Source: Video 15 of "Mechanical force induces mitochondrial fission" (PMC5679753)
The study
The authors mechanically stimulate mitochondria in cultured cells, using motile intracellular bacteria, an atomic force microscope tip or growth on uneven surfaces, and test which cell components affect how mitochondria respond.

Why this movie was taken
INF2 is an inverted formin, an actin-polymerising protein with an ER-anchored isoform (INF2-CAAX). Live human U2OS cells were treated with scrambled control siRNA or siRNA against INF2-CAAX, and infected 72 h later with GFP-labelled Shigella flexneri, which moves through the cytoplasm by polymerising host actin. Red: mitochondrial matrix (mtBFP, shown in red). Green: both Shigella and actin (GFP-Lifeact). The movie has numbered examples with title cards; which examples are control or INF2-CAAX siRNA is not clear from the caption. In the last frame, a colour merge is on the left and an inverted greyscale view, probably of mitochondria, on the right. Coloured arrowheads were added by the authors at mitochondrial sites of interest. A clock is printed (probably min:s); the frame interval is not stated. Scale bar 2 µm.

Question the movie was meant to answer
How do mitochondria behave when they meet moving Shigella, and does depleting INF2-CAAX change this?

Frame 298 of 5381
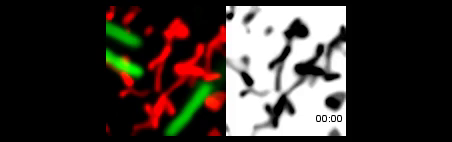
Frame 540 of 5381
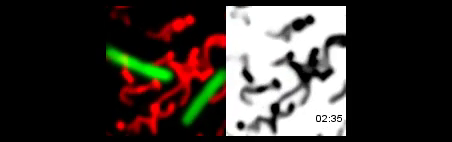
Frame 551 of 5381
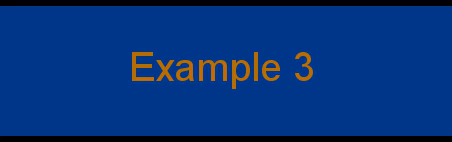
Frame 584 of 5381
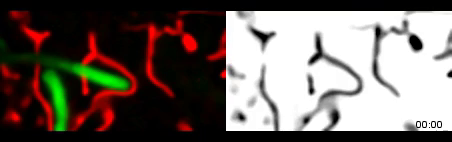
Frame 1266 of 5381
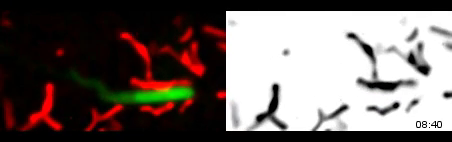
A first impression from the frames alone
The bacterium presses two mitochondria together and they appear to join, then zip into one body. Seen: at 00:25 the hairpin apex and the neighbouring tubule are separate. By 02:30 the apex lies on the neighbour, and the two make a three-way junction with a thick, matrix-rich segment. At 04:40 two parallel limbs enclose an elongated loop closed at both ends. By 06:45 the loop is gone and one dense bar remains, which is later remodelled as part of a single branched mitochondrion (08:10 to 12:25). Inference: the push may hold two membranes together long enough for mitofusin/OPA1 fusion at two points, followed by lengthwise zippering. The movie was made to study what force does to a struck mitochondrion; force-driven apposition and fusion would be an opposite outcome at the same contact. Tight bundling below the resolution limit could look identical.

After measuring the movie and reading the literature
Pushed mitochondria bundle; fusion is not shown
In one recorded event a moving bacterium presses one mitochondrion along another and the pair looks welded, but the image cannot tell fusion from two thin tubes lying too close together to be separated.

The test that matters, exchange of matrix or membrane between the two mitochondria, cannot be made with one matrix label. What follows therefore rests on shape and on one event (1 of 1).

Mitochondria continually meet, slide over one another and sometimes fuse. The first reader proposed that a Shigella pressed two tubules together so that they fused at two points and zippered into one. The shapes are as described, with two changes to the story.

First, the push did not make the first contact alone. Between 00:15 and 01:20 the neighbour moved about 10 px toward the hairpin, the apex about 8 px, and the bacterial tip only about 4 px. At about 01:50 the two were resolved apart again in one sampled frame. The bacterium then advanced about 26 px between 02:00 and 03:30, and stalled while the loop and bar formed.

Second, the apparent closing of the loop near 06:00 was not a merger. Profiles fixed on the mid-loop lose their dip there (0.04), but the object is about 10 px wide, roughly two tubules, and it reopens to 0.66-0.74 at 06:15. The same measure gives 1.00 when the loop is plainly open. From 06:20 the bar is unresolved and clipped at the display limit. Its upper part splits again from 06:55; its lower part does not. Integrated signal across the bar is about twice that of one limb, as overlap predicts, though one tube holding both matrices would give the same.

Evidence against simple bundling should be weighed. The lower bar never reopens; by about 11 min the double signal on its right half is gone without a tubule seen to leave; and a four-way branched body persists to 25:40. One hidden fusion site is a fair rival. So is sliding out of the plane.

A similar collapse of pushed tubules into a dark bundle is visible by eye in one of four other movies (Video 3). No unpushed contacts were counted, so cause is untested.

In the source paper I found this movie used only for INF2-independent fission, with no report of joining. Paired fusion and fission without a push is known from PMC3359327, and actin-linked fusion with new partners from PMC11076292.

Conclusion: bundling below the resolution limit about 68%, one fusion site about 20%, zippering about 8%. The welded look is best treated as an imaging limit; the physical apposition is real but ordinary. Photoactivating one partner would decide.

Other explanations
(a) Bundle plus fusion at one site, most likely late (about 09-12 min): about 0.20. For: long persistence as one body, loss of double signal, and a free end that lies left of the stem at 06:55 though the neighbour's end began on the right. Against: sliding in depth, or the hairpin's own side bud (f622-739) being that end, gives the same picture; no transfer label.
(b) Two-point fusion then lengthwise zippering, as proposed: about 0.08. For: after 06:20 the middle is one unresolved bar whose lower part never reopens. Against: the upper part re-splits from 06:55. Double signal does not exclude it, since one tube holding both matrices would give the same.
(c) Loop formed within a single mitochondrion: about 0.04. Against: both tubules can be traced into the bundle before it opens.
Cause: a role for the push is untested under every rival. There is one event, no unpushed comparison was counted, and first contact was at least half the neighbour's own movement.
Artefacts: display clipping; possible denoising and bleach correction; held frames at arrowheads (f1144-1171, f1198-1225) not counted as separate time points.

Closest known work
PMC3359327 (opened, passages read): nearest. Fusion followed by fission and other paired events in HeLa and MEF cells, checked with photoactivated GFP. Same: mitochondria meet, join and part within tens of seconds. Differs: no bacterium or push, and content mixing was tested.
PMC11076292 (opened, passages read): an actin wave fragments mitochondria, which then fuse with new partners, tested with photoactivatable GFP. Differs: fusion follows actin disassembly, not pressing of two tubules together.
PMC4929004 (not opened, search abstract only): mitofusin docking ring at extended contacts between isolated yeast mitochondria; no force.
PMC5679753 (source, passages read): collisions analysed for fission only.
Left as new: only a single description of two tubules bundled ahead of a pushing bacterium; fusion itself is not demonstrated.

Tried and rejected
My first valley measure scanned a whole window and in some frames picked neighbouring structures (for example f1063, f1126, f1234); I replaced it with profiles fixed on the mid-loop. That test also weakened my earlier argument: the 06:00 closing was two unresolved limbs, so its reopening does not refute zippering. Total signal and bar brightness were rejected as fusion tests, because fusion and overlap predict the same and the display clips. Not run: content transfer (impossible here), counts of unpushed contacts, quantification of Video 3. Not resolved: whether the end seen from 06:55 is the neighbour's end or the hairpin's bud. A join at about 15 min (f1729-1783) was noticed but not pursued.

